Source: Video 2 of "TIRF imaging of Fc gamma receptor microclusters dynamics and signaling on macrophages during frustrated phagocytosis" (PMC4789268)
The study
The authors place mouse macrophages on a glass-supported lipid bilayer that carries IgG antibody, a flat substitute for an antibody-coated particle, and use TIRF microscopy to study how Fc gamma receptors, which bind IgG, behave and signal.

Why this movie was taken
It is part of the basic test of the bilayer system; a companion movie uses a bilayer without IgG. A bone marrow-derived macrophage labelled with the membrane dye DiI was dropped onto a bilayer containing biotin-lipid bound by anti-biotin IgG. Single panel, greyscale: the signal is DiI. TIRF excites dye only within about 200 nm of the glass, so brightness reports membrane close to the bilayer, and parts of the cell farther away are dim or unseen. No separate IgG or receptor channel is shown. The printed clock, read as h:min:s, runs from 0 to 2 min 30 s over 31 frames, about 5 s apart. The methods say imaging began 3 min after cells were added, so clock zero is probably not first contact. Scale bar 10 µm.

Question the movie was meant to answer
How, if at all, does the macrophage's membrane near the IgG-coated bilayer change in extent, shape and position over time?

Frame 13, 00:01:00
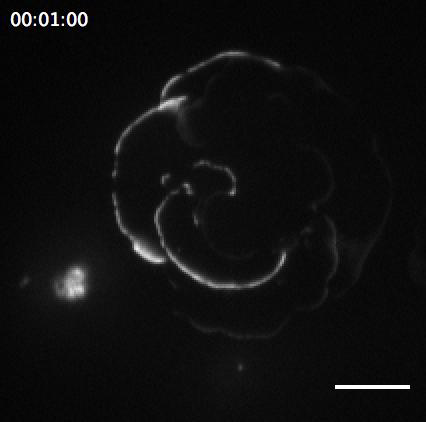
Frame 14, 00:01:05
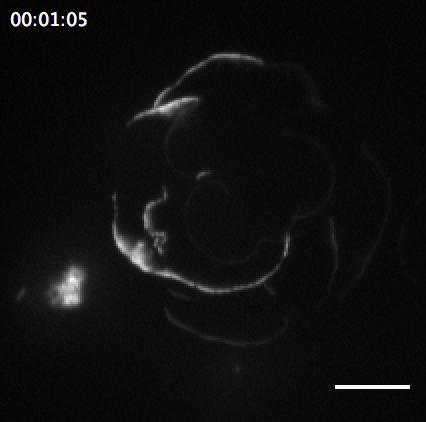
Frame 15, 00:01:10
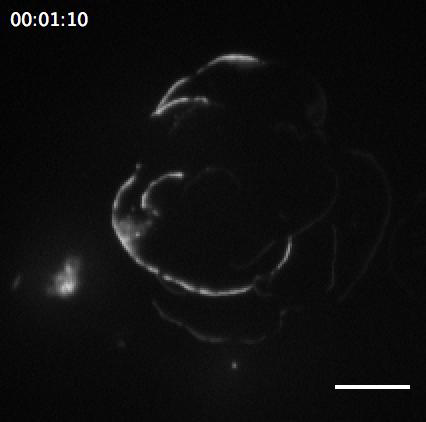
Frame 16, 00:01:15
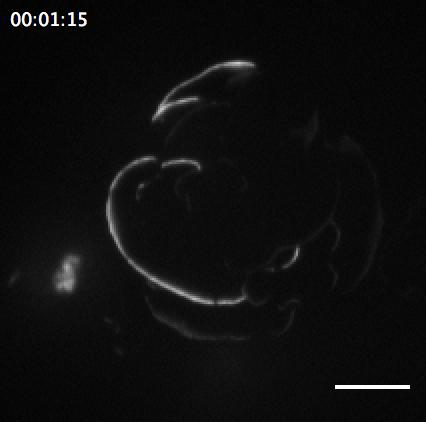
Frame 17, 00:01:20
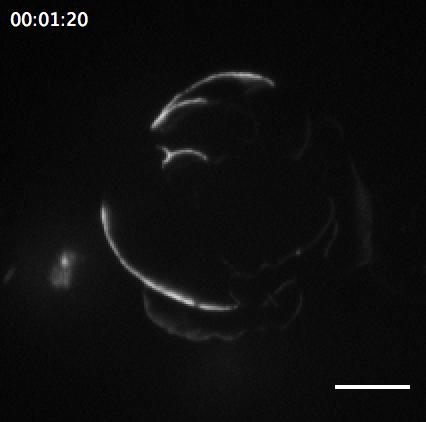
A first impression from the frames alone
A torn piece of an inner front appears to survive for about 40 s, cross to another sector and become the new leading margin. Seen: the inner front splits at 1:05. Part joins the rim, and the other part remains as a short curl. This piece can be followed through 1:10-1:30 as a short arc that first moves toward the upper arc. It then lines up with the rim tip, fuses by 1:40 and becomes the upper half of the front that advances from 1:50. The old lower bright edge shortens over the same period. Inference: margins are replaced by successive front 'generations' rather than one lamellipodium protruding continuously. This would suit a persistent travelling structure (actin wave segment or membrane fold) that keeps its identity. Identity across 5 s gaps is not certain, especially at 1:35, when the pieces form a beak-like junction. The background says nothing about such replacement.

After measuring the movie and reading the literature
An inner membrane front becomes one edge sector
In one spreading macrophage, one bright arc of membrane contact that starts well inside the footprint moves steadily outward for about 50 seconds and becomes the outermost visible line in one sector after the old edge there fades, but it cannot be shown to be the scrap that tore off a moment earlier.

A macrophage meeting an IgG-coated surface spreads as if swallowing it. TIRF with DiI shows thin lines where its membrane nears the bilayer. The first reader proposed that a scrap of an inner line, torn at 1:05, survived, crossed to another sector and became the new leading margin.

The test this needs, following the scrap through 1:05-1:15, cannot be passed at 5 s. The sector change falls almost wholly in those two steps, with centroid jumps near 5 um; afterwards the arc hardly moves sideways until its lower end grows back. In the curl's own sector the feature reaches about 10 um and is gone by 1:20. A dim ring with a bright tip lies beside it as another possible parent. Survival and crossing of a torn piece are not shown.

The later half holds, narrowly. On 3 of 10 rays (120-140 degrees) a bright arc is found in every frame from 1:15 (1:10 on one ray) to 2:00, moving from about 6 to 15 um at 0.17 um/s; no shuffled frame order reproduced it (0/300 per ray). From 1:55 it is the outermost detected line on 7 of 7 rays between 115 and 145 degrees. The old edge there had dimmed from 199 to about 20 grey levels. It was not seen to be overrun: at 120 degrees it was still 2.8 um ahead when last detected. The lower bright edge shortened from about 110 to 44 degrees.

Is this how margins are normally renewed? The counts speak against a rule. Of three inner fronts in this cell, one became the outermost line. A lower one advanced just as steadily and became the brightest line, but a dim line stayed outside it on 3 of 4 rays. A third had not reached the edge by 2:30. In the two other IgG cells, with other labels, the rim widened almost continuously; without IgG there was only blur. There is one DiI cell on IgG.

The best account is overlapping contact contours expanding outward, bright over a changing part of their outline. Whether these are lobes, actin waves or folds moving in height is untested. The paper says only 'dynamic ruffling' and 'multiple dynamic pseudopods'; Fig. 2b skips the event, and Figs 3-4 show other cells. The nearest known result opened is a review citing circular actin waves in macrophages on IgG glass at 2.4 um/min. What is left as new is one faster, DiI-imaged inner front becoming one edge sector. Imaging at 0.5-1 s with DiI and actin in many cells would decide.

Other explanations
1. One torn fragment survives and crosses sectors (first reader). For: its upper tip in frame 14 lies about 1 um from part of the frame-15 arc. Against: about 5 um jumps only where sampling fails, loss in its own sector, second possible parent. About 15%.
2. Membrane height changes only: old line lifts out of the TIRF field, a fold already inside is lowered progressively outward. For: rim sectors vanish and return in 5-10 s (150-170 deg, fr 17-19); old upper line fades without being reached, and a dim line persists outside the lower front. Against: steady 50 s advance at one speed. About 20% as the whole account; a likely contributor in any case.
3. Travelling ventral actin wave as driver. For: circular waves reported in macrophage frustrated phagocytosis. Against: no actin channel here; no matching front seen in the one actin cell; speed about 4 times the cited 2.4 um/min. About 25% as driver; overlaps with the best explanation and cannot be tested here.
4. Chance linking, drift, encoding. Against: 0/300 shuffles, no repeats, neighbouring contours move in opposite directions. Under 5% from frame 16 on.

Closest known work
Nearest: PMC12111861 (opened; review) summarising Masters et al. 2016 (original not opened): circular actin/phosphoinositide waves on the ventral face of RAW macrophages in frustrated phagocytosis on IgG glass, about 10 um rings, 2.4 um/min, in 10% of cells; it also says propagating cortical waves give rise to ruffles and lamellipodia. Same: rings expanding inside the footprint during FcR-driven spreading. Differs: actin probe, slower, no take-over of the margin described there. Left as new: one DiI-imaged event in which an inner line becomes the outermost visible line in a sector, at about 10 um/min.
PMC2851664 (opened): Dictyostelium ventral actin waves that change direction, fuse and split; no IgG, actin probe.
PMC3206032 (opened): U2OS ventral F-actin waves independent of the cell edge, 1.6 um/min.
PMC4789268 (source, opened): "multiple dynamic pseudopods" in this cell.
PMC5154761, PMC7616836 (abstracts only): macropinocytic cups and waves.

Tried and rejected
Ridge-component linking by nearest distance: curl and outer rim form one component in frames 14-16, so parentage is not settled. Radial tracks at 100-110 and 150-190 deg: failed, claim narrowed. My first wording that the new front overtakes the old edge: rejected for the upper rays, since the old line is lost before being reached. Lower-sector front as a full second replacement: rejected, a dim line stays outside it on 3 of 4 rays (230-250 deg). A third dim inner contour: does not become margin by frame 31. Drift, repeats: none found. Other movies: no replacement seen. Ten literature searches.

